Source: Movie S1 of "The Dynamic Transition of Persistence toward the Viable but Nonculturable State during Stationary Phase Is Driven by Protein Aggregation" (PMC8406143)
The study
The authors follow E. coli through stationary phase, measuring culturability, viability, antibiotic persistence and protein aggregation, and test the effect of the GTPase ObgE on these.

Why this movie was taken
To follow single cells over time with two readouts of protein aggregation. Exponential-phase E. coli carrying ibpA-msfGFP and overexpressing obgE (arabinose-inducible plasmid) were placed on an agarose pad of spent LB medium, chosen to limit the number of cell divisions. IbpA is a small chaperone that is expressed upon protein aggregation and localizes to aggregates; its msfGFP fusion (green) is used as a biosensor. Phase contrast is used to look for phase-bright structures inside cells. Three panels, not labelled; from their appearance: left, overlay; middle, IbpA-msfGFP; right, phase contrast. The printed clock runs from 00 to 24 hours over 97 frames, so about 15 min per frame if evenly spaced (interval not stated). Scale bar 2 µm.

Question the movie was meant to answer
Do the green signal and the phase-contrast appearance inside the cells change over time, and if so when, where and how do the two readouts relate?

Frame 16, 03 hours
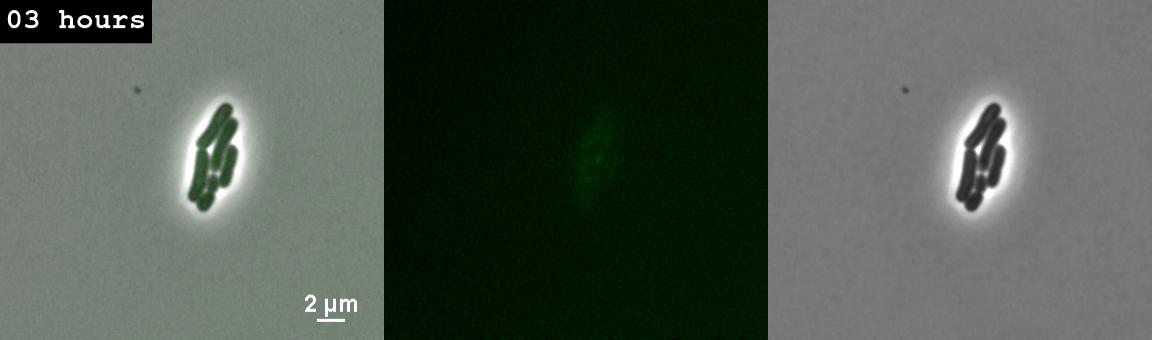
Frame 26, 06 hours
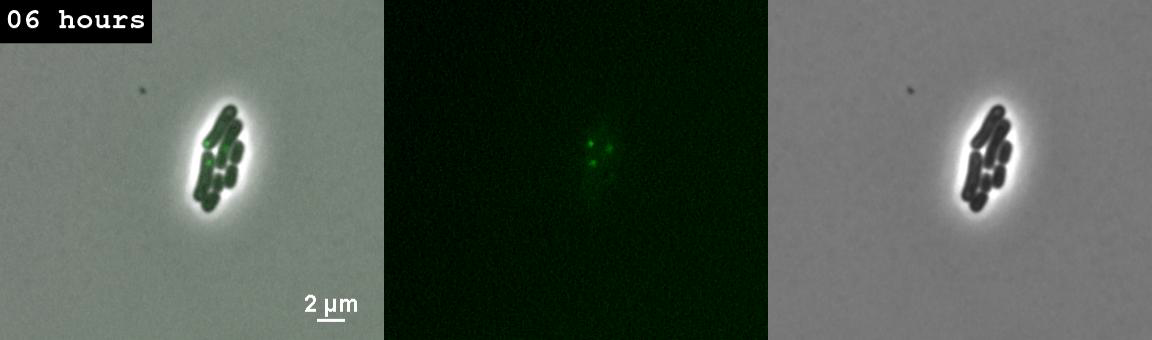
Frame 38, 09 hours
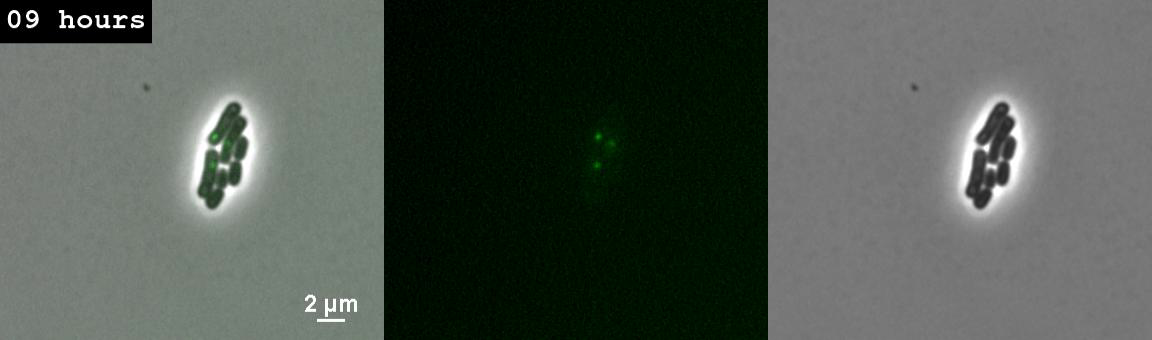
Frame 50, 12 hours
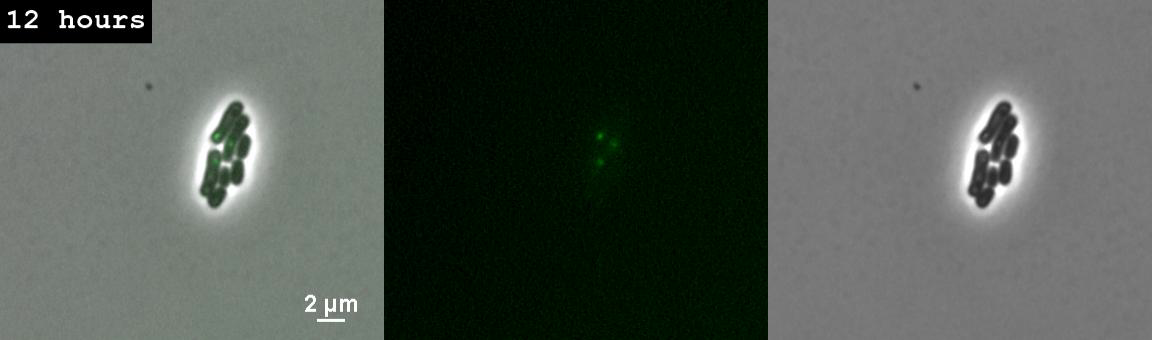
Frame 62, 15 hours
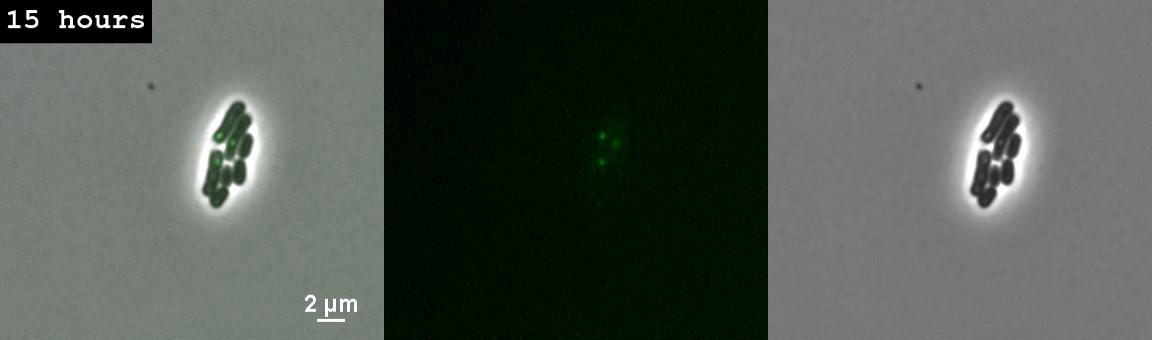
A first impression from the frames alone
Roaming aggregates in two separate cells become immobile at nearly the same time, about five hours after growth stops. Seen: both foci shift between frames until about 09 hours, then hold position to the end. The first phase-bright spots become discernible within about 1-2 hours. Inference: near-simultaneous arrest in separate cells suggests a shared change such as energy loss, a less fluid cytoplasm or nucleoid compaction. Aggregate growth alone is less likely because IbpA signal does not rise, although IbpA-poor protein could enlarge them. Known: loss of metabolic activity is linked in other work to reduced mobility of large particles in bacterial cytoplasm. A link to entry into dormancy is a guess.

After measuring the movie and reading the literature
Roaming protein clumps stop moving in starved bacteria
In one small colony of starved E. coli, both protein clumps that had been roaming (2 of 2, in two separate cells) slowed and stopped within the same one to two hours, at about the time they began to be visible without fluorescence; why they stopped was not tested.

Untested first: these movies hold no energy, pH, DNA or inert-particle readout and no unexposed control, so the cause of the arrest cannot be decided here.

What is seen. Starved E. coli overexpressing obgE form IbpA-marked aggregates on a spent-medium pad. Three foci were followed. Two roam, in separate cells (B and C), by about 3-6 px (0.2-0.4 um) per frame within a confined stretch of the rod. Both slow over frames 35-42 and then move only 0.2-0.5 px per frame. Change-points are frames 40 and 41, near 10 h and 5-6 h after colony area plateaus. The third focus, A, was already at a pole and nearly still, which rules out a tracking artefact. The observation is confirmed for 2 of 2 roaming foci; 'nearly the same time' means one pair of cells within 1-2 h.

IbpA signal does not rise at arrest. Phase signal at the B and C sites starts to rise at about the arrest or within an hour after it; the order is not resolved. A change in the aggregate itself therefore remains a strong rival.

Against a general freeze: in cell C a dark band away from the focus wanders by about 0.6 um until about frame 74, with the cell edge still. Focus A also moves 0.27 um inward and widens in frames 35-38, beginning at a defocused phase frame. This could be a third sign of a shared change or a sign of disturbance.

Movie S2 shows arrest in wild-type cells after ofloxacin: both foci of a non-growing rod hold from frames 18-19 and one focus of a filament from frame 16, while a fourth still wanders. Arrest thus does not need obgE or spent medium, but it is neither universal nor tightly synchronous there. Movie S3 does not test it.

Best account, as inference at about 40%: large bodies lose mobility as energy falls. Maturation (30%), nucleoid caging (15%), imaging or pad effects (10%) and chance synchrony (5%) remain. A link to dormancy is untested.

The passages read and Fig. S1E, the only plot of this experiment, give intensities, not positions. The nearest opened paper (PMC2957392) already reports mobile IbpA foci in mid-stationary E. coli and immobile clusters in late cells. What is left is the timing of the switch in individual cells at interior sites: a new case of a known kind. The 2025 follow-up (PMC11770139) could not be opened.

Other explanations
1. Aggregate maturation: growth by IbpA-poor protein, hardening, or sticking to nucleoid or envelope (30%). For: phase signal at B and C starts to rise at about arrest; other material in C still moves. Against: no rise in IbpA; shared timing not explained unless maturation is clock-like. Fold change in MSD is not a Stokes-Einstein test here, because MSD before arrest is limited by the domain.
2. Nucleoid rearrangement caging the foci (15%). For: interior stop sites; A moves inward at the same frames; known nucleoid confinement. Against: no DNA marker.
3. Light dose, pad change or refocus (10%). For: one shared field; f35 is defocused and A's move begins there. Against: phase sharpness recovers by f36; S2 foci stop after 16-19 frames. Not excluded; no unexposed control.
4. Independent arrests that coincide by chance (5%): arrest real, synchrony not.
Drift or tracking artefact: excluded for the arrest, since A moved about 0.1 px per frame in f31-34 while B and C moved several px.

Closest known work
Nearest opened: PMC2957392 (passages read). IbpA-YFP foci in mid-stationary E. coli moved pole to pole until they met immobile inclusions; large polar IbpA-YFP clusters in late stationary cells did not move (data not shown); refractile bodies late. Same: mobile early, immobile late IbpA foci. Differs: foreign overexpressed protein, separate cultures, no transition followed in one cell. Left as new: the time of the transition in individual cells (2 here, 2 in S2), at non-polar sites.
PMC3636022 (passages read): aggregates diffuse passively, confined by nucleoids; covers the roaming, not the arrest.
PMC4850707 (passages read): energy-depleted yeast lose particle mobility; cites Parry 2014 for a glass-like bacterial cytoplasm.
PMC8858994 (passages read): polar phase-bright foci in aged E. coli; no mobility in passages seen.
PMC13386906 (passages read): review; liquid-to-gel aggresomes with prolonged stress.
PMC13707461 (review, passages read): glass-like cytoplasm in inactive bacteria.
Not opened: Parry 2014 (not in collection; from memory the closest mechanism); PMC11770139, the same group's 2025 paper on liquid-to-solid maturation (not in collection), may overlap; PMC7298701, stationary-phase E. coli cytoplasm (search opening only), may argue against a glassy state.

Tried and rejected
Drift/tracking artefact for the arrest: rejected (focus A as control). Channel shift for A's inward move: fitted shift is about 1 px and in the wrong x direction, but the fit is coarse, so unlikely rather than excluded. Pole or wall capture: rejected for B and C. More IbpA: rejected. Colony shrinkage: area falls about 1% f29-61, no step. Whole-cell vitrification: weakened by the dark band in C, whose identity is unknown. My own stronger claim that aggregates stop first and densify afterwards: withdrawn, the order is not resolved. First reader's 'about 09 hours': slightly early, steps of 1-2 px persist to f40-41. First reader's 'hold position to the end': true within about 0.5 px per frame.

